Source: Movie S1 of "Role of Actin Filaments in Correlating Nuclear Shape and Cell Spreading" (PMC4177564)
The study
The authors use cultured mouse mesenchymal stem cells to ask whether and how the area a cell covers on its substrate is related to the projected area of its nucleus. They vary the substrate and growth conditions, apply drugs and other perturbations, and measure both areas from images.

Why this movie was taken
It follows individual live cells over time after plating, with no drug treatment described. The caption says the coverslips were coated with fibronectin solution for 1 h and kept at 37°C; the main text, where it cites this movie, mentions plastic culture dishes instead. It is a single-panel view: the grey image appears to be phase contrast, and blue marks the nucleus (Hoechst dye according to the methods; the caption does not name it). There are 17 frames. The printed clock runs from 00:00 to 01:20, most likely hours:minutes, which would be about 5 min per frame. Scale bar 10 µm.

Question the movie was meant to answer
After plating, what happens over time to the outline of each cell and to the outline of its nucleus, and are the two related?

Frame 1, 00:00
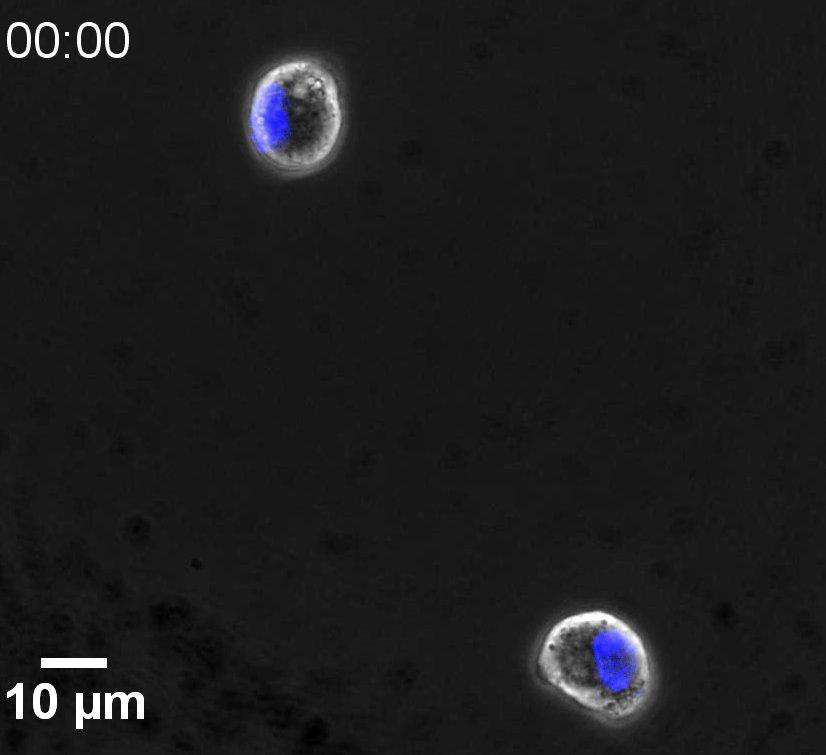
These two mouse mesenchymal stem cells have probably only recently met their substrate and are still compact, most likely held so by cortical actomyosin tension. Each covers a patch only about 13-17 µm across, and its bright phase rim marks a thick, steep-sided body. The lower cell is slightly angular, with a blunt corner on the side away from its nucleus, perhaps an early adhesion or protrusion; neither cell has a broad, thin lamella.

In other adherent cells, integrins bind fibronectin and cluster into adhesions, while Arp2/3-driven actin polymerisation pushes the margin outward and myosin II pulls on the new anchorage. How such a cell widens its nucleus is disputed. It may press the nucleus down or pull on it through LINC complexes, yet in spreading fibroblasts nuclei flattened without actomyosin activity or LINC complexes, provided the cells still spread, suggesting that moving cell edges can shape a compliant nucleus through the cytoplasm (PMC8730821).

The experiment asks whether nuclear projected area follows cell area within the same cell as it spreads. At this starting point, Hoechst-stained DNA shows a small nucleus, roughly 6 by 10 µm, set off-centre against one side of each cell. The upper nucleus appears as a blurred crescent, so its true outline is uncertain: it may be tilted or partly out of focus in a tall cell. A top view gives area, not nuclear height or volume.

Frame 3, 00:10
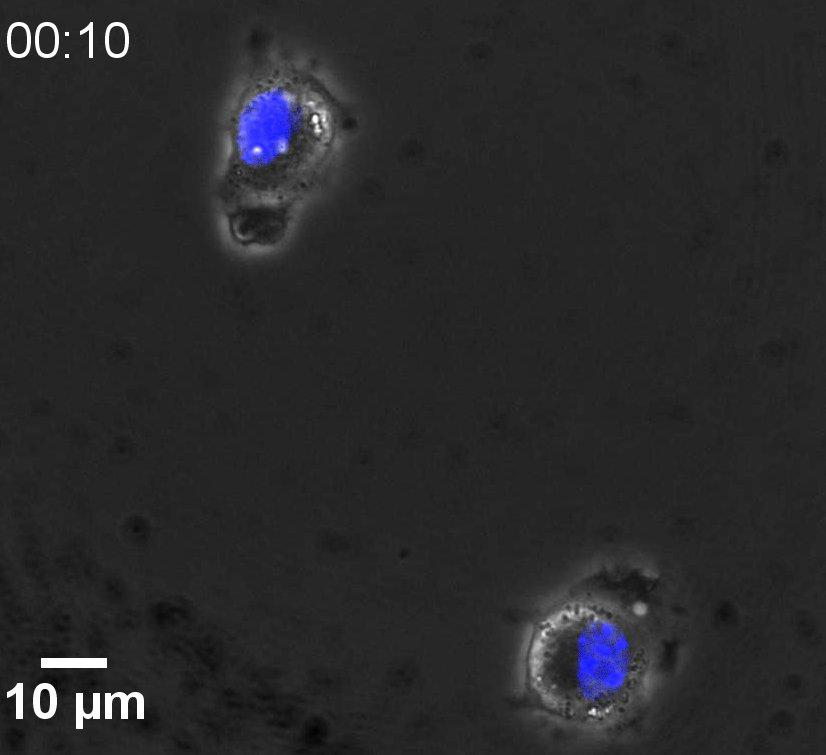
Both cells have broken out of their rounded state and begun spreading, mostly in the last five minutes. At 00:05 they were still compact and bright-rimmed, although the upper cell already showed a small, dark tongue a few micrometres long at one end. The lower cell had even rounded off its blunt corner by then, so that corner was not a lasting foothold. Now the upper cell has a broad lobe where the tongue was, making it nearly 30 µm long. The lobe's bright halo means it is thick, so it may be a bleb or ruffle rather than a thin lamella; newly seeded mouse mesenchymal precursors also bleb (PMC4773234). The lower cell extends dark, ragged lamellae mainly on its nuclear side and keeps its bright rim on the other. Arp2/3-driven actin growth, held by new integrin adhesions, probably powers these lamellae.

The nuclei widen over the same interval, to roughly 8 by 11 µm, and show clearer outlines. Flattening cortex pressing from above, cytoskeletal pull, or drag from the moving cell edges could do this within minutes. However, tilted nuclei settling flat into focus would also look larger, and the lower nucleus looked patchy at 00:05, so the increase is only approximate. Cell and nucleus expand together here, but five-minute sampling cannot show which leads.

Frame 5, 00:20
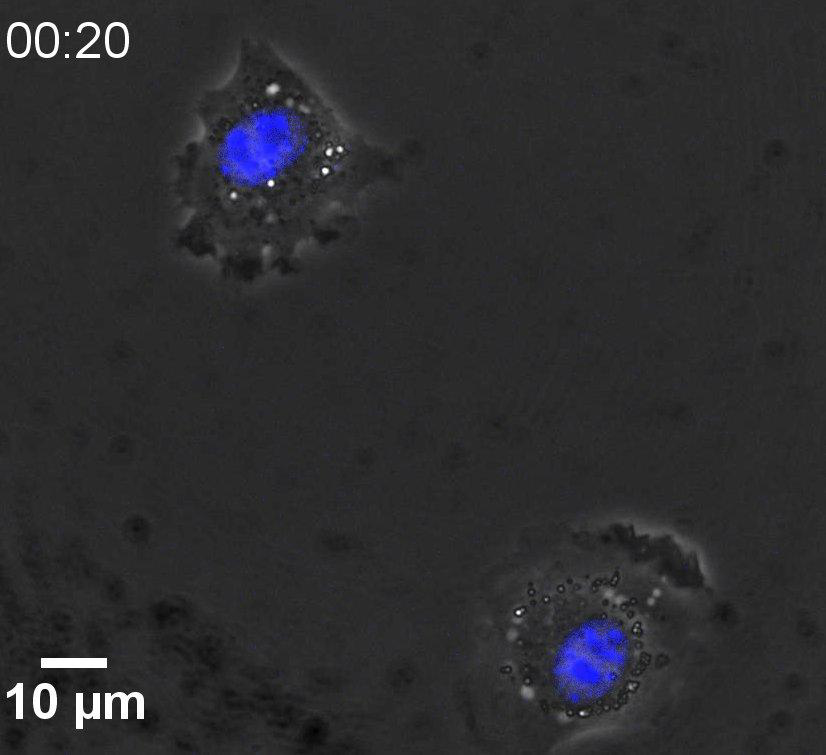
Both cells have moved from first protrusion to full flattening, and each now spans roughly 35 µm or more. Most of the bright rim is gone by 00:15, as the bodies thin. The upper cell replaces its thick lobe with ragged lamellae. Concave edges between its corners suggest adhesions holding while actomyosin pulls the margin inward. The lower cell is still testing directions: one dark lamella has given way to a thick, bright-rimmed knob at 00:15, perhaps a bleb or folded ruffle, and by 00:20 the knob is gone while a broad lamella advances on an adjacent side. Refractile granules stay around its nucleus, marking thicker cytoplasm inside a thin margin.

The nuclei widen in both directions, most clearly across their short axes, and nearly all of this is present by 00:15. In the upper cell the Hoechst area then holds steady while the footprint grows by another sixth or so, to about 750 µm². Early flattening that stops before spreading does fits compression, or drag from the moving margins, though settling of a tilted nucleus remains possible without height data. Between 00:15 and 00:20 the upper nucleus also turns about 25° in the plane, its nucleoli turning with the outline. Nuclear area rises with cell area, but proportionally much less.

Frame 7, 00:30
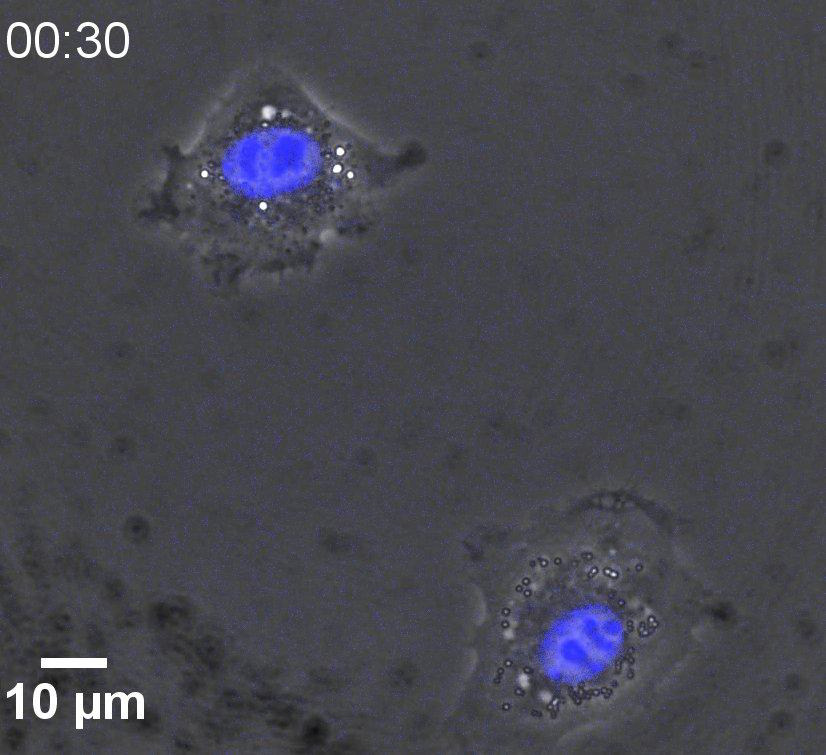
The upper cell is redistributing its footprint rather than enlarging it, holding near 750 µm². Its apex draws back about 4 µm, mostly by 00:25, while opposite corners lengthen, widening the cell from roughly 36 to 44 µm. The long concave edges running from the apex to those corners suggest tension between adhesions, so actomyosin is probably reshaping a margin that actin is still pushing outward.

Its nucleus turns with the cell. The Hoechst outline and the two phase-dark nucleoli both swing another 25-30° toward the wider axis, so the nucleus mainly rotates as a unit, perhaps under torque from the redistributing cytoskeleton. The outline also looks longer, about 10 by 15 µm at 00:30, but the image brightens in that frame and the nucleoli stay the same distance apart, so real elongation is not shown.

The lower cell pushes its leading lamella farther out by 00:25, and the lamella's thick, dark ruffle has become a thin arc by 00:30, while another corner appears beside it. Its nucleus shifts about 2 µm inward and turns slightly, with its nucleolar spacing unchanged. Nuclear widening has thus slowed along with spreading in the upper cell, while nuclear orientation follows the changing cell shape.

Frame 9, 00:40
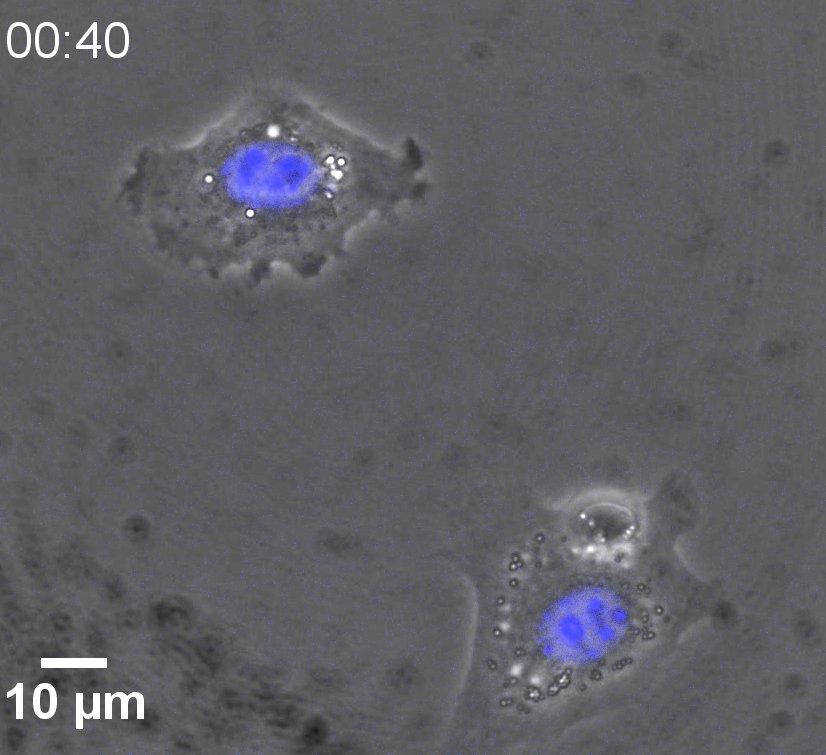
Both cells are now remodelling their footprints more than enlarging them, and their nuclei have nearly stopped widening. The upper cell's apex has drawn in by another 3-4 µm while its side corners reach about 47 µm apart, so gain along one axis is largely offset by loss along the other. The margin opposite the apex is now scalloped, with dark points joined by short concave arcs, probably adhesions holding against actomyosin tension. Its nucleus shifts about 2 µm away from the retreating apex and turns another 15° or so, suggesting mechanical coupling, while its nucleoli stay almost the same distance apart.

The lower cell's ruffle arc has gone by 00:35. By 00:40 a thick, bright-rimmed dome over 10 µm wide stands there, with granules around its edge: perhaps a bleb, a closing dorsal ruffle or a locally retracting lamella. Its nucleus moves about 3 µm toward this side and turns roughly 15-20° in the plane. Its phase-dark nucleoli keep their arrangement, so it moves and turns as a unit rather than tumbling, and they spread 7-8% farther apart, which suggests slight further flattening. Part of this cell lies outside the field, making its total area uncertain.

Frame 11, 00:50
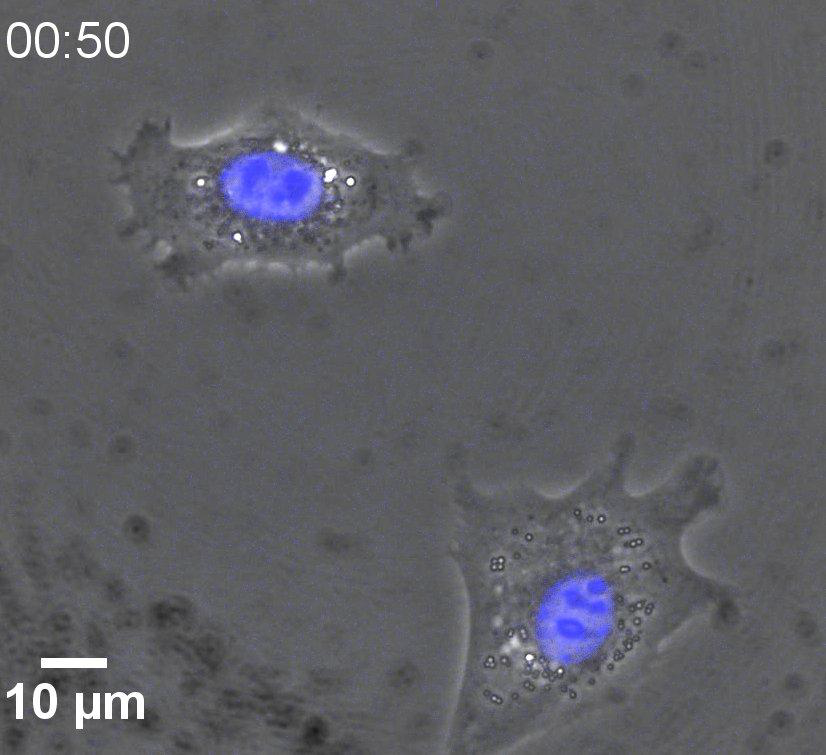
The lower cell resolves its thick dome into a thin, anchored margin by 00:45, so a transient bleb or dorsal ruffle fits better than a lasting retraction. The granules around it spread back into flat cytoplasm. Its margin now runs in concave arcs between slender corners, one lengthening by about 4-5 µm by 00:50, probably adhesions at the tips resisting actomyosin tension.

Its nucleus reverses its turning. Having rotated slowly one way up to 00:40, it swings about 36° back by 00:45, as the dome disappears, and a few degrees more by 00:50. The nucleoli turn together with almost unchanged spacing, so the nucleus rotates as a unit rather than stretching. A sudden change in the balance of actin or microtubule forces around it, perhaps linked to the collapse of the dome, could cause this, but the timing alone does not prove it.

The upper cell lengthens to about 50 µm as its apex and opposite margin draw in. Its nucleus moves about 2 µm farther from the apex. It looks slightly larger in Hoechst, but its nucleolar spacing is unchanged, so this probably reflects image brightness. The nuclei now change position or orientation more than area.

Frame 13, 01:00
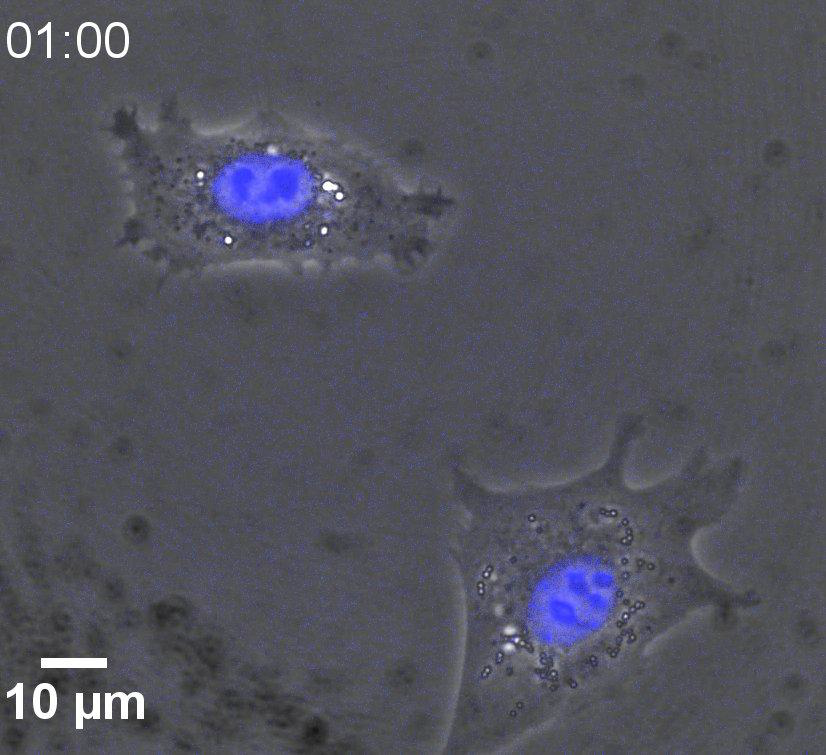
The lower cell is consolidating its margin onto fewer, longer anchors. Two small concave arcs beside its slender central process have merged into one smooth arc, probably because a weak adhesion between them let go and actomyosin tension straightened the edge. The remaining tips still advance about 3 µm, and the broad lobe thins and splits into prongs, so actin protrusion continues locally while the edge between tips is held taut.

Its nucleus changes direction again: it turns back by about 20°, all by 00:55, undoing roughly half of the previous swing, while moving about 2 µm toward this anchored margin over the whole interval. The nucleoli keep their arrangement, which again fits whole-nucleus movement, and the reversals suggest a fluctuating balance of cytoskeletal forces rather than one steady torque.

The upper cell stays a little over 50 µm long, but sharpens its corners as the margin on one side of the apex draws in and the opposite margin straightens. Its nucleus remains about 15 by 10-11 µm. Neither nucleus widens beyond frame-to-frame variation, suggesting that nuclear area has nearly levelled off while cell shape keeps changing.

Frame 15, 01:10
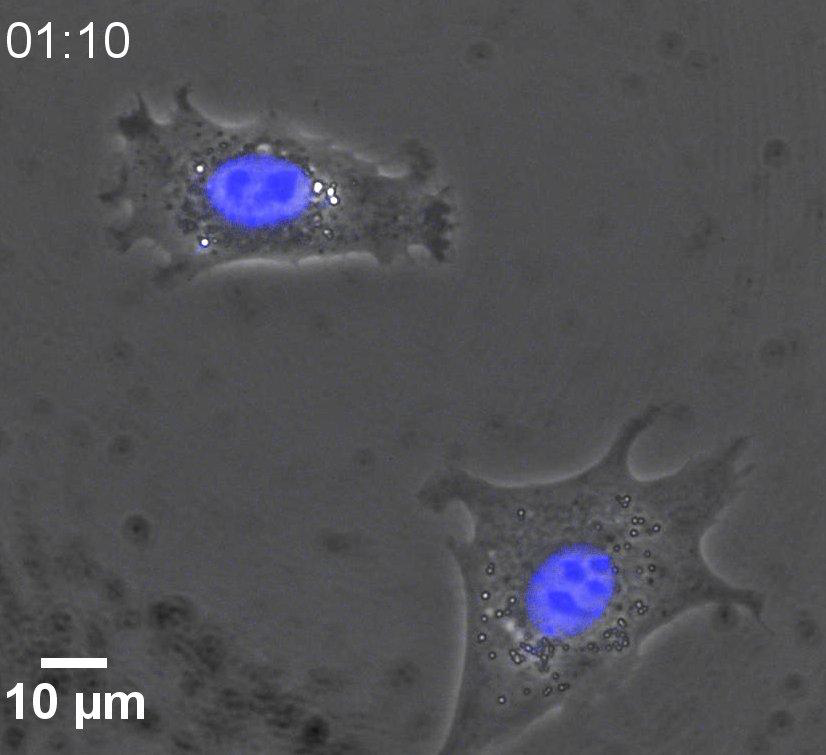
Both cells keep spreading locally while tension hollows the margin between their anchors. The lower cell's corner nearest the upper cell grows a small dark ruffle by 01:05, then a blunt foot about 5 µm long by 01:10, probably new Arp2/3-driven protrusion from an established adhesion. Its central process lengthens about 3 µm, while the pronged lobe narrows to a single tapering process, continuing the consolidation onto few anchors.

The upper cell replaces the pointed end of its long axis with a blunt, ruffling front by 01:05, and by 01:10 another lobe projects beside it. At the opposite end, spikes stand out between deepening arcs, so the cell lengthens only slightly, to about 54 µm.

The lower nucleus moves 1-2 µm toward the many-pronged margin and turns less than 10°, its nucleolar pattern intact and only a few per cent wider. The upper nucleus looks up to 1 µm larger each way only at 01:10, when Hoechst contrast also changes; its nucleoli come no farther apart than at 01:00, so renewed expansion is not supported.

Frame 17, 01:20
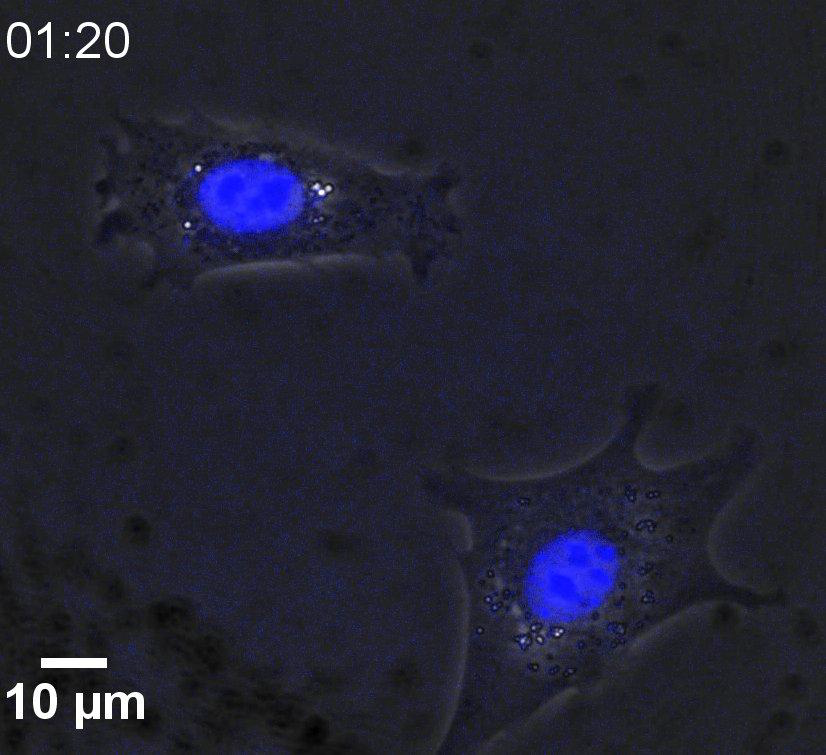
Both cells are reinforcing a few anchors and letting weaker ones go, while their nuclei stay almost constant in area. The upper cell's scalloped long margin becomes nearly one smooth arc by 01:20, and the spikes near one end withdraw, probably as adhesions fail under actomyosin tension; its opposite end splits into two corners. The lower cell extends two processes by about 3 µm, and one tip broadens. The darker phase image makes the thinnest margins uncertain.

The upper nucleus stays near 16 by 11 µm and the lower near 15 by 12 µm, shifting about 2 µm; the lower one turns only 5-10°. The few phase-dark nucleoli, roughly 2-5 µm wide, keep their arrangement. The Hoechst outlines look larger as the dye signal brightens, but the nucleoli move apart by only about 2% in the upper cell and 4% in the lower.

Overall, nuclear area rose mainly during early rapid spreading. It then levelled off in the upper cell and probably crept up in the lower, while footprints continued changing. This supports coupling within each cell, but two untreated cells cannot establish its cause.

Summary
A cell landing on a substrate turns a round, cortex-bound body into a thin sheet. Actin polymerisation probably pushes the margin out, integrin adhesions hold it and actomyosin tightens it between anchors. Force may reach the nucleus through the flattening cortex and LINC links, but in spreading fibroblasts nuclei flatten without LINC complexes or actomyosin activity if the cell can still spread (PMC8730821), so drag from the moving margins is another candidate. None of these molecules is labelled.

At 00:00 both mesenchymal stem cells were compact, 13-17 µm across, with small, eccentric nuclei. Spreading took off between 00:05 and 00:10, and by 00:20 both cells were thin and about 35 µm or more wide. The nuclei widened mostly before 00:15. From 00:20 to 00:40 the upper cell drew in its apex and lengthened sideways, while its nucleus rotated toward the same axis. After 00:40 both cells consolidated scalloped edges into smooth concave arcs between fewer anchors. Their nuclei mainly moved and, in the lower cell, turned back and forth.

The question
The movie answers this partly. Cell and nuclear outlines expand together within each cell, most clearly from 00:05 to 00:15. By rough tracing, the upper cell's area rises about fivefold by 01:20, from some 190 to 970 µm², and its Hoechst area about threefold, so the relation is positive but not proportional. From 00:40 to 01:20 the upper cell gains another fifth or so while its shape changes greatly. Its Hoechst outline grows by a third or more, but the signal brightens and its nucleoli stay the same distance apart to within about 2%, so much of that growth is probably not real. In the lower nucleus the nucleoli spread about 15% apart over the same time, suggesting slow continued flattening. Nucleoli can shift inside a nucleus, so this is indirect.

The starting nuclear areas are unreliable because tilt or defocus may hide part of each nucleus, and the lower cell leaves the field. Two cells at five-minute intervals, without height data or perturbation, show association, not order or cause.

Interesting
1. The lower nucleus swings to and fro while its nucleoli keep their arrangement: about 30° one way from 00:20 to 00:40, about 40° back by 00:50, then about 20° the first way by 00:55. It may be turned as a unit by a fluctuating balance of actin or microtubule forces. The swings are clear, their cause a guess. Test by tracking nucleoli after nocodazole, dynein inhibition or LINC disruption.

2. The upper nucleus turns about 50° between 00:15 and 00:30, aligning with the cell's new long axis. The nucleoli turn with the outline and its aspect ratio stays near 1.4, so this is rotation rather than reshaping: cell shape may direct nuclear orientation separately from area. The rotation is clear, its link to cell shape rests on one cell. Test with micropatterns of equal area but different aspect ratio, adding confocal height and volume.

3. The lower cell raises a thick, granule-edged dome at 00:40 that is gone by 00:45, and a smaller bright knob at 00:15 is gone by 00:20. Each could be a bleb releasing cortical pressure, or a ruffle folding back. The events are clear, their identity is not; blebs in the paper's compression movie are smaller, phase-dark knobs. Test by faster imaging with F-actin and membrane reporters and fluorescent dextran: a bleb would begin without actin, whereas a ruffle would be actin-rich and might take up dextran.

